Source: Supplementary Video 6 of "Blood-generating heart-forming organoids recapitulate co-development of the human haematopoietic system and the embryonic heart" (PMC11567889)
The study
The authors embed aggregates of human pluripotent stem cells in Matrigel and differentiate them by WNT pathway modulation (CHIR99021, then IWP2). To make blood-generating heart-forming organoids (BG-HFOs), they modify their earlier heart-forming organoid protocol by adding growth factors and cytokines that drive endothelial and blood cell formation. They then examine the tissues formed and their function.

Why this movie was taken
It is part of the functional check of the heart tissue. One live BG-HFO made from the hES3 NKX2.5–eGFP reporter line is filmed in a single fluorescence view. Green is the NKX2.5–eGFP transgene, which marks cardiomyocytes; it is not a calcium sensor. The paper describes the front view of these organoids as an eGFP-negative inner core, an eGFP-positive myocardial layer around it and a partly eGFP-positive outer layer. Scale bar 500 µm. The frame interval, total duration and exact age of this organoid are not given.

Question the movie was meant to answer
Does the eGFP-positive tissue move, and if so, where, when and in what spatial pattern?

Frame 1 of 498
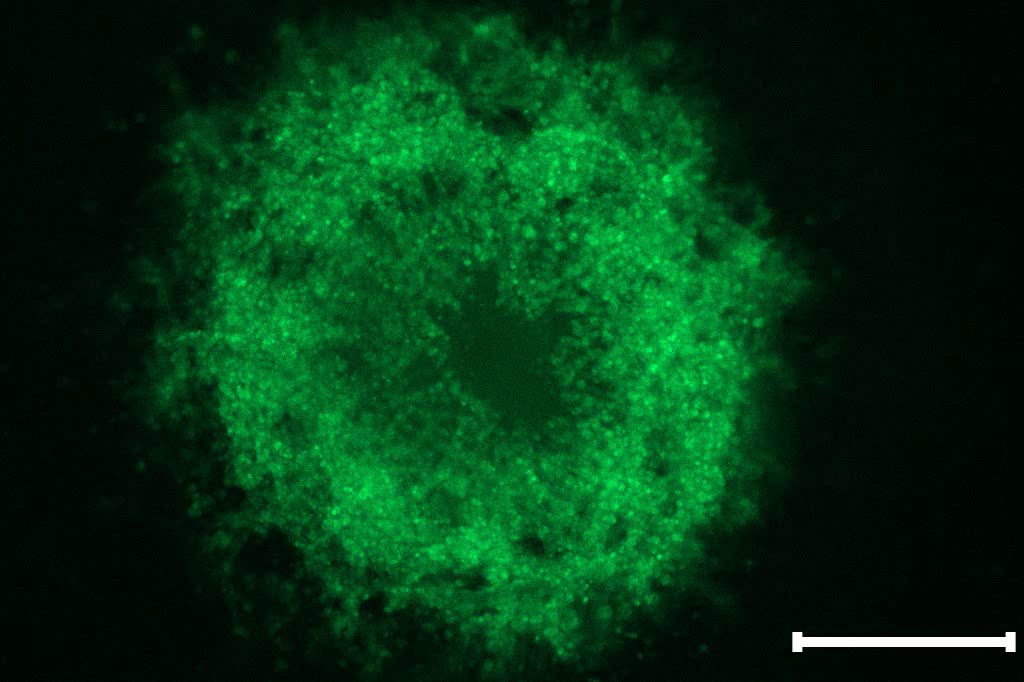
The heart-forming organoid has sorted itself into concentric tissues, with NKX2.5–eGFP cardiomyocytes packed into a broad myocardial ring about 1.2–1.4 mm across. The ring surrounds an eGFP-negative core, seen here as an irregular gap roughly 250–300 µm wide. Cardiomyocytes become dimmer or sparser toward that core. Outside the ring, the edge frays into scattered eGFP-positive cells among unlabelled tissue, matching the partly positive outer layer the authors describe. The small dark gaps within the myocardium are probably unlabelled cells, vessels or cavities, which eGFP alone cannot distinguish.

In human cardiomyocytes generally, spontaneous depolarization spreads through gap junctions, calcium enters and is released from internal stores, and sarcomeres shorten; calcium reuptake then lets the cells relax. If these cells are well coupled, the ring should pull together as one sheet; if not, patches should twitch separately. Because eGFP reports cell identity rather than calcium, contraction must be read from displacement of the labelled cells, and brightness changes could simply reflect tissue moving through focus. Unlabelled tissue could also be dragged passively.

For now the myocardium is continuous around the core, so a structural path for coordinated contraction exists. A single frame cannot show whether it is relaxed or mid-beat, so this serves only as the reference position.

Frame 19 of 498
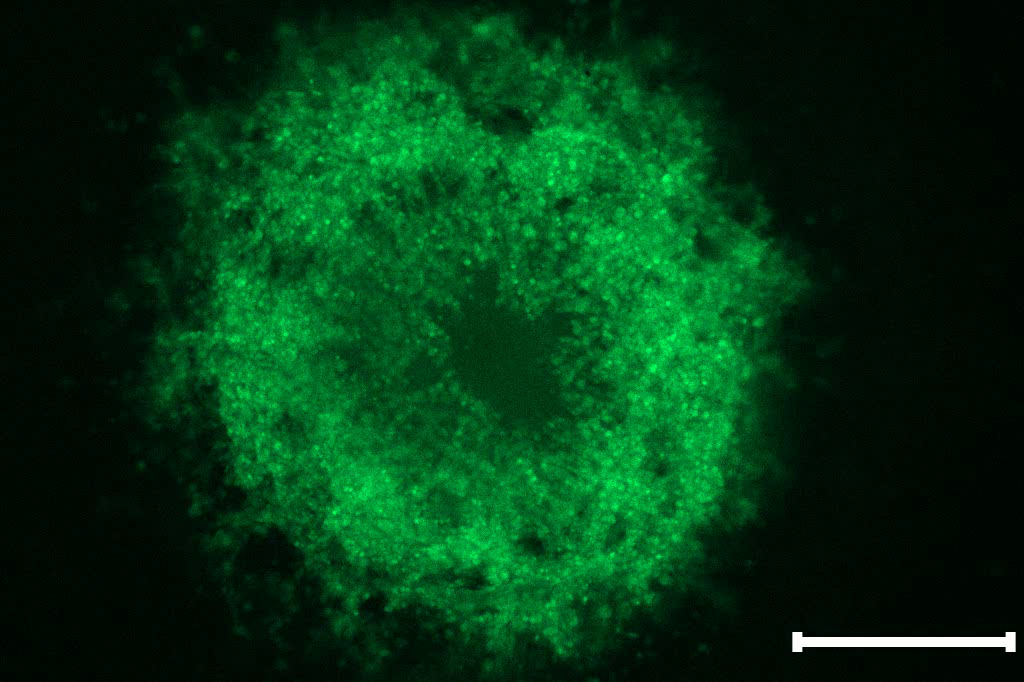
The myocardium finishes relaxing from an earlier beat, rests briefly, then makes a full contraction that is still unwinding now. At frame 1 the flank beside the broad dim inner zone sat about 8 µm from rest, in the pattern of a late relaxation, so filming began at the tail of a beat. After a still spell, cardiomyocytes in the wall away from the dim zone shorten from frame 12. The ring is most contracted near frames 15–16, with tissue displaced by about 9 µm on average and 12–15 µm in the outer wall and far flank, roughly one cell diameter.

The first wall compacts by about 9% in area and draws neighbouring myocardium along the ring toward it. The far flank is first stretched slightly, then shortens a frame or two later. That order fits activation spreading both ways round the ring, and is harder to explain by passive pulling alone. The dim inner zone stretches by about 2%, so the core is not squeezed.

By the current frame the wall is within about 2 µm of rest while the flank is still about 8 µm away. eGFP reports neither voltage nor calcium, so conduction remains an inference.

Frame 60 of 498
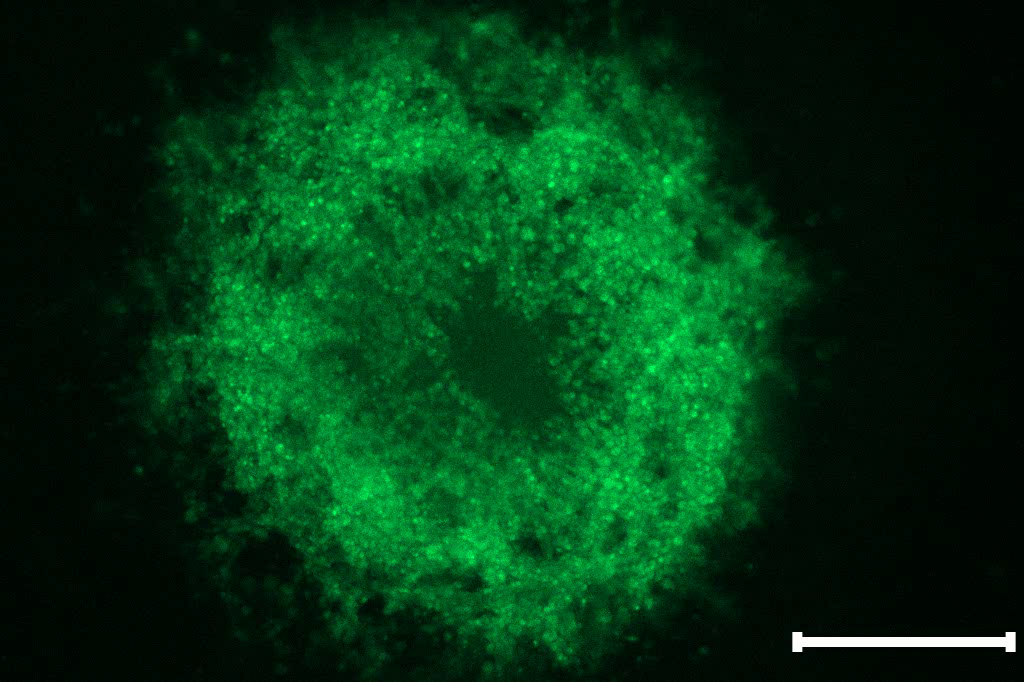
The myocardium completes its relaxation within a few frames and then stays at rest. The flank beside the broad dim inner zone, still about 8 µm from rest at frame 19, is within 1 µm by about frame 22. The whole ring then holds position, to a fraction of a micrometre, for more than thirty frames. In the current frame the wall away from the dim zone shows at most a hint of movement, about 1 µm, too little to call a beat.

The wall that shortened first also relaxed first and the far flank last, so the lag is carried through the whole cycle. Later activation of that flank would do this, although slower recoil could add to it. In cardiomyocytes generally, relaxation needs calcium reuptake into stores, after which stretched tissue recoils; pacemaker-like cells then drift back toward threshold. eGFP shows none of these steps.

The ring now returns to a stable resting shape, so the displacement at frames 12–19 was a reversible contraction and not drift or a lasting change of focus. About 48 frames have passed since that beat began.

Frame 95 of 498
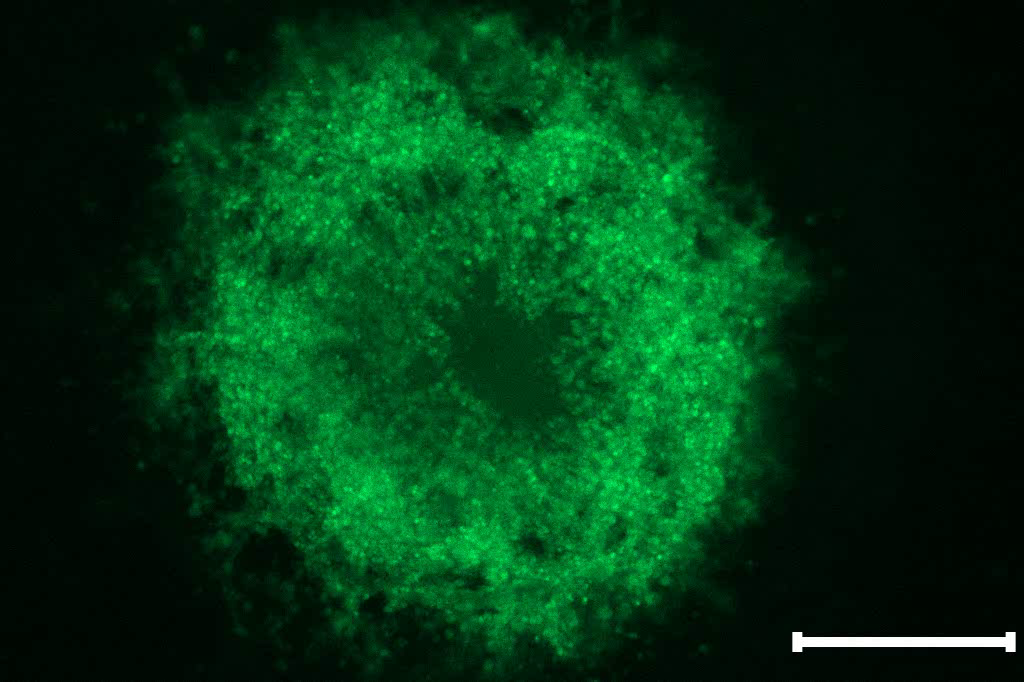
The myocardium beats twice in this interval. Cardiomyocytes in the wall away from the broad dim inner zone shorten first at frame 61, and again at frames 88–89, with a complete return to rest between the two. In each beat that wall smears, then stands about 12 µm from rest with its local area reduced by about 9%, while the flank beside the dim zone moves about 15 µm, mostly sideways along the ring toward the contracting wall.

The flank lags by one to one and a half frames at the start and by about two during the return. By the current frame the wall is within about 2 µm of rest while the flank is still about 7 µm away. The starting wall is the same in both beats and matches frame 12, so a stable initiation site there is likely, with excitation spreading round both arms of the ring, probably through gap junctions. Voltage and calcium are not reported, so the conduction path is inferred from movement alone.

The onsets are 49 and then only 28 frames apart, so the rhythm is recurrent but irregular. Variable timing is expected of pacemaker-like cells; human embryonic stem cell-derived cardiomyocytes show beat-rate variability in other recordings (PMC6773847).

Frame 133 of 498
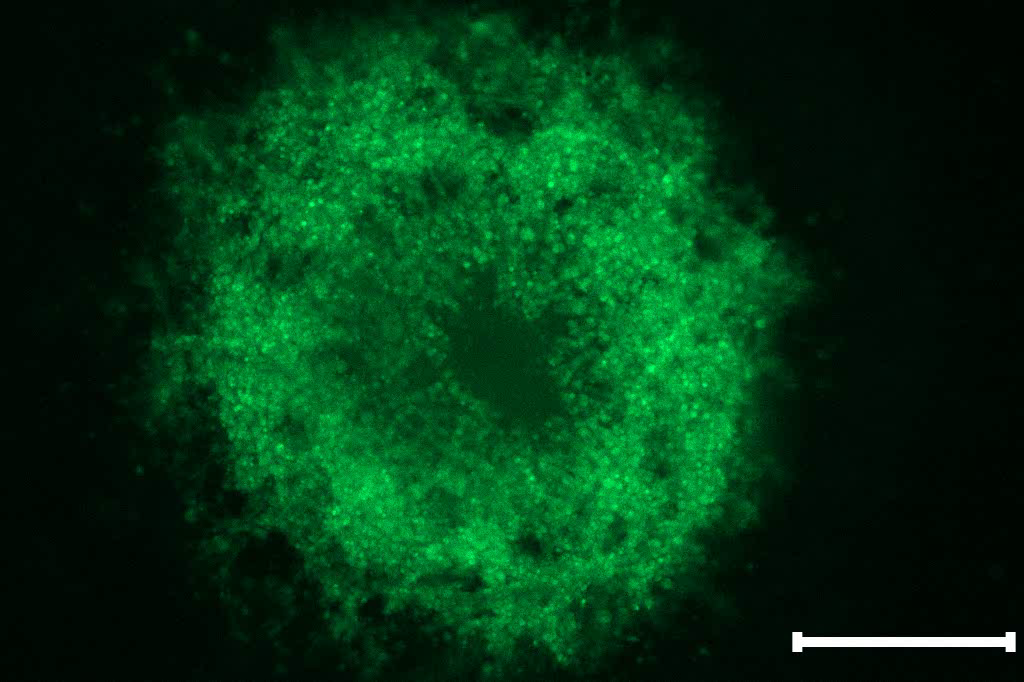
The myocardium completes its relaxation from the beat that began at frames 88–89 and returns to rest. At frame 95 the flank beside the broad dim inner zone was still about 7 µm from rest. It is within about half a micrometre by frame 100, and the ring then holds position to the current frame.

This quick return is the third one seen, so the reversible shortening of frames 12, 61 and 88 is a repeated heartbeat-like cycle. A passing change of focus is unlikely, because the movement has the same regional order each time. In human cardiomyocytes generally, calcium reuptake releases the cross-bridges and stretched tissue then recoils; the fast return fits this, but eGFP reports neither step.

About 45 frames have passed since the last onset without another beat. After spacings of 49 and 28 frames that is within the range so far, so the rest lengthened again and the short gap before frame 88 did not begin a sustained faster rhythm.

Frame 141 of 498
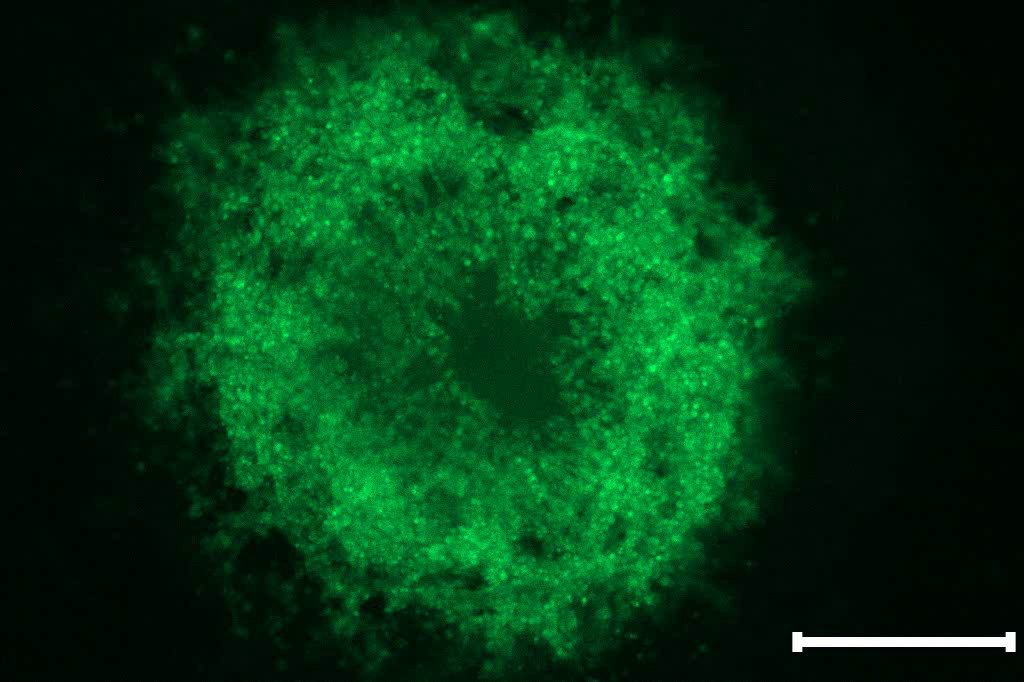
The myocardium makes its fourth full contraction of the recording, beginning at frame 134 in the wall away from the broad dim inner zone. Cardiomyocytes there smear one frame later, then compact by about 9% in area as neighbouring myocardium is drawn along the ring toward them. The ring is most contracted near frame 137. By the current frame that wall is within about 2 µm of rest.

The flank beside the dim zone takes part again. It moves about 14 µm, mainly sideways toward the first wall, about one frame behind it, and still sits about 5 µm from rest now. The dim inner zone and the core border do not shorten. They are stretched by about 2–3% and pulled toward the contracting wall, which suggests that force comes from the bright myocardial band while the centre follows passively.

The same site has led every beat so far, which supports one dominant initiation site. Spacings of 49, 28 and 46 frames show that its timing varies. The unchanged pattern at different spacings suggests that variation lies in when pacemaker-like cells reach threshold and not in how the ring contracts, although eGFP shows neither step.

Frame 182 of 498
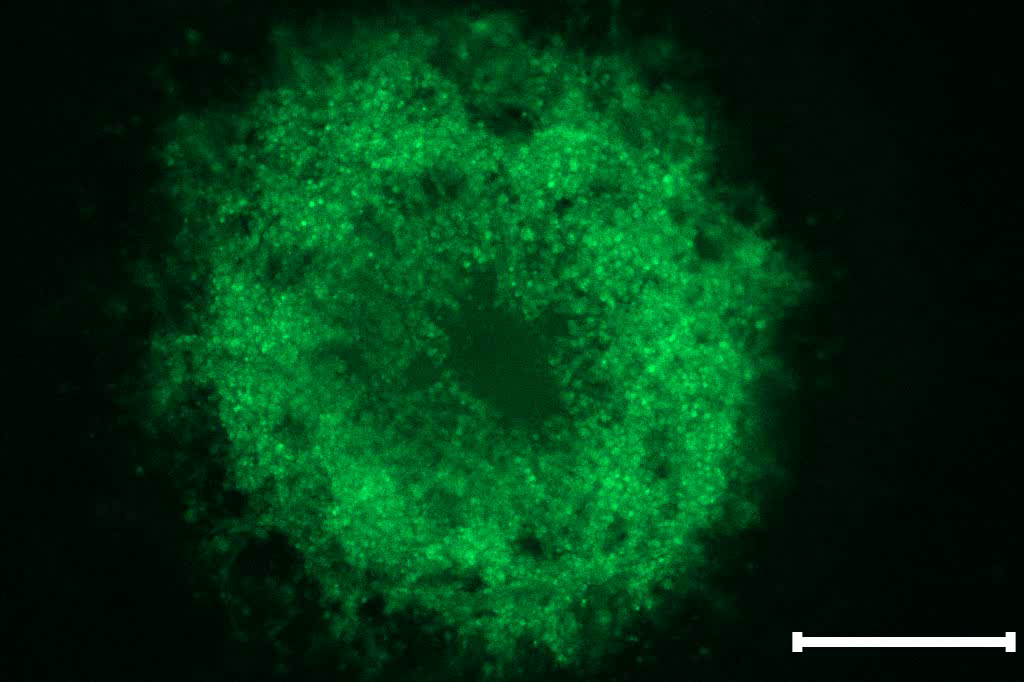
The myocardium finishes relaxing from its fourth contraction, then stays at rest. The flank beside the broad dim inner zone still sat about 5 µm from rest at frame 141 and is within 1 µm by frame 146. The whole ring then holds position to the current frame.

The order is again wall first and this flank last, as after each earlier beat. Delayed activation of the flank could produce it, and the slight stretch of the flank before it shortens favours that. Slower recoil of softer tissue could still add to the late return, and eGFP cannot separate the two.

About 48 frames have passed since the fourth onset without another beat. That is close to the longest spacing so far, 49 frames, so the pause is not unusual. The resting position has shifted by less than about half a micrometre since the previous rest, so the tissue recovers its shape elastically and shows no lasting deformation from repeated shortening.

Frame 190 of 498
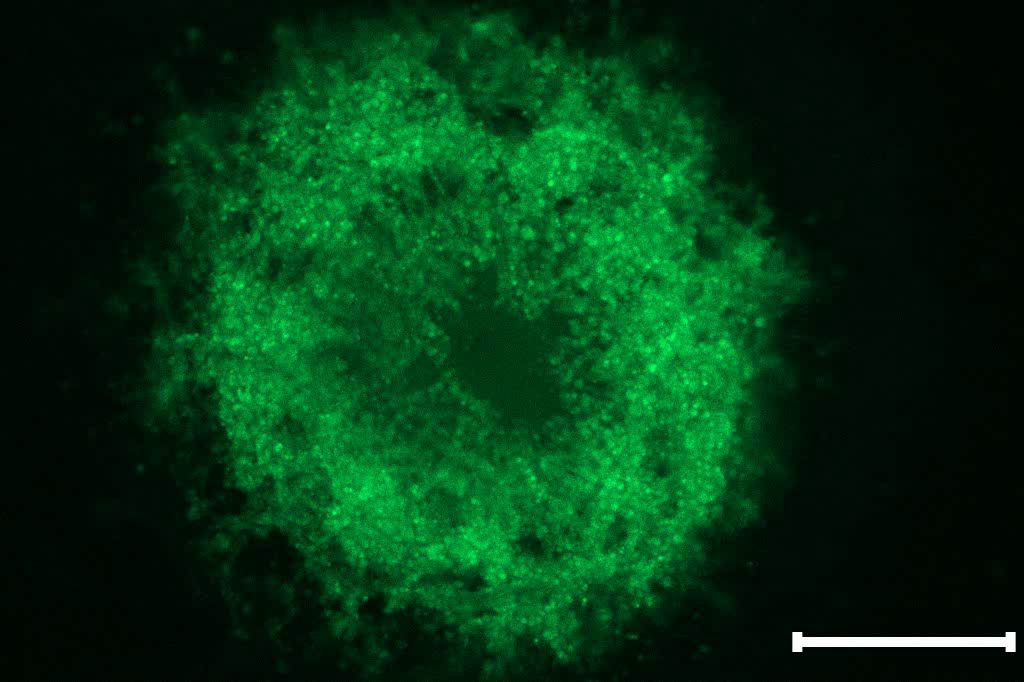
The myocardium makes its fifth contraction, beginning at frame 183 in the wall away from the broad dim inner zone. Cardiomyocytes there smear into streaks as they are pulled inward, while cells bordering the eGFP-negative core stay sharper. By frames 185–186 the ring is most contracted: the first wall has lost about 9% of its area, and tissue on both sides converges along the ring toward a point within that wall.

The flank beside the dim zone follows about one frame later and moves about 14 µm, chiefly sideways along the ring. In the current frame the wall is within about 2 µm of rest and the flank within about 3 µm. The core border nearest the contracting wall is drawn outward by up to about 9 µm, so the core widens slightly and is not squeezed.

The spacing is about 49 frames, after 49, 28 and 46. A site that leads every beat fits a stable pacemaker region exciting coupled cardiomyocytes. In related heart-forming organoids, calcium imaging showed some spreading from a distinct initiation point and more often a circular pattern (PMC8192303). Complete rest between beats argues against a continuously circulating wave here.

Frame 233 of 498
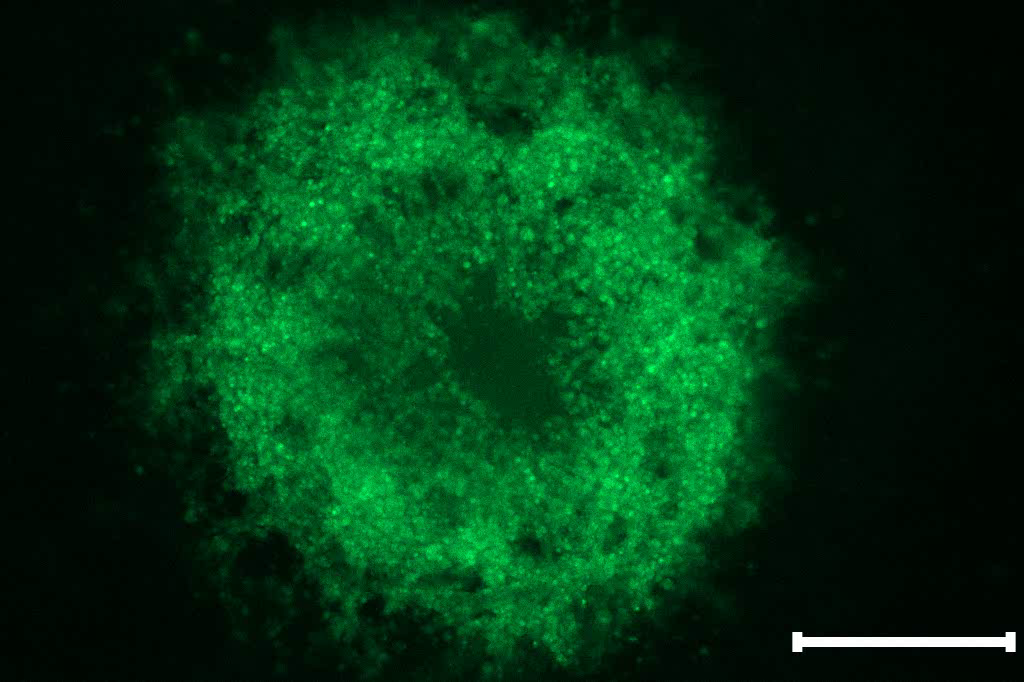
The myocardium finishes relaxing from its fifth contraction and then rests. The flank beside the broad dim inner zone, still about 3 µm from rest at frame 190, settles within the next three frames or so, about ten frames after the beat began. The ring then holds position to the current frame.

The late return of this flank has followed every beat, so it is a reproducible part of the cycle. Later activation and slower recoil could each contribute. Every full beat so far has displaced the ring by about 9 µm on average, and nothing approaching that occurs during this rest, so no weaker beat is hidden in it.

About 50 frames have passed since the fifth onset, slightly longer than any spacing so far. The ring is therefore mechanically still for roughly four-fifths of this cycle. In cardiomyocytes generally, such a pause is when pacemaker-like cells drift toward threshold, so this long pause probably means a slower approach to threshold, though eGFP does not show it.

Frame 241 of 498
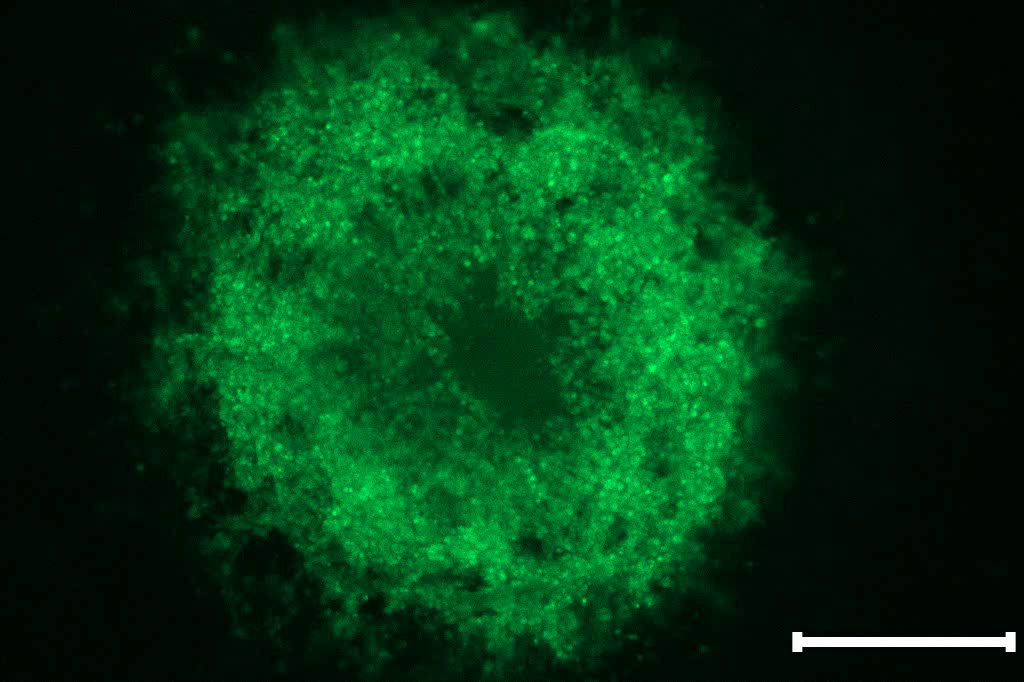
The myocardium makes its sixth contraction, beginning at frame 234 in the wall away from the broad dim inner zone. Cardiomyocytes along that rim smear into streaks, then compact by about 9% in area near frames 236–237. The ring reaches the same average displacement as before, about 9 µm, and the wall is within about 1.5 µm of rest by the current frame.

The flank beside the dim zone starts about one frame later. It is first stretched by about 1%, then shortens weakly and slides about 14 µm along the ring. It is still about 4 µm from rest now. The brief stretch before shortening suggests that this flank is loaded by its neighbours before its own cells contract.

This spacing, about 51 frames, is the longest so far, after 49, 28, 46 and 49. Apart from the short second interval the rhythm is fairly regular. A repeated starting site fits one dominant pacemaker region, but its cells cannot be identified with eGFP. The centre is again stretched slightly instead of narrowing, so the contracting band pulls outward on it.

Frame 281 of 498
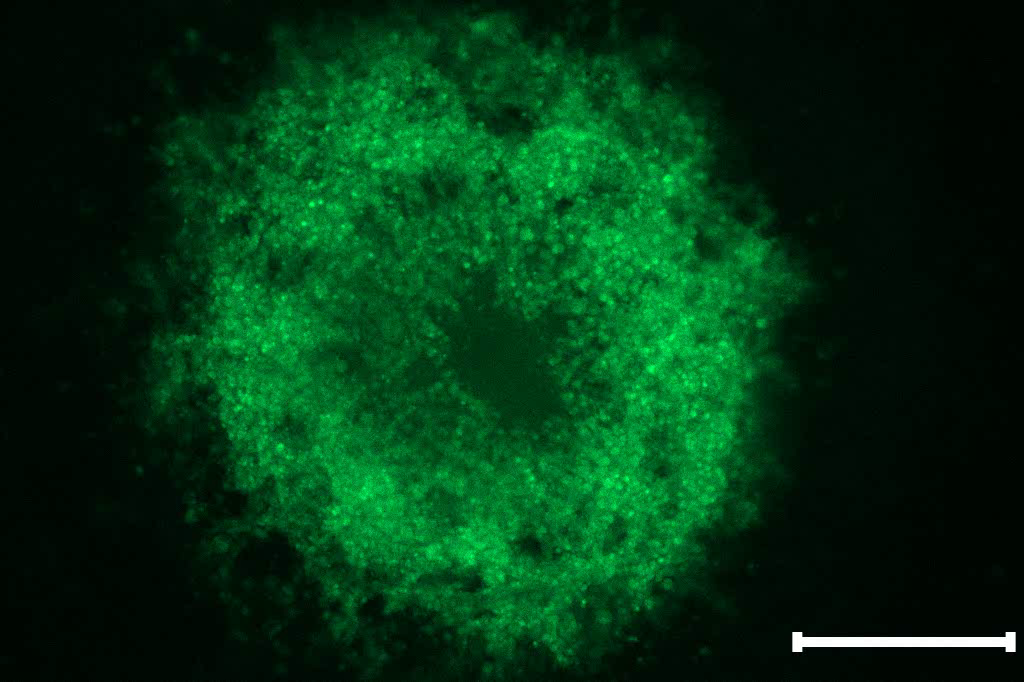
The myocardium finishes relaxing from its sixth contraction and then stays at rest. At frame 241 the flank beside the broad dim inner zone was still about 4 µm from rest. It settles within about three frames, and individual bright cells then hold position to the current frame. Recovery is again regional, wall first and flank last, so it is not a drift of the whole organoid.

In cardiomyocytes generally, relaxation needs calcium reuptake and elastic recoil; slow recoil or late activation could each explain the lag here.

About 47 frames have passed since the sixth onset with no further beat. The last three spacings were about 46, 49 and 51 frames, so this rest does not break the rhythm. A steady pacemaker would predict the next beat within a few frames, which gives the regularity a direct test.

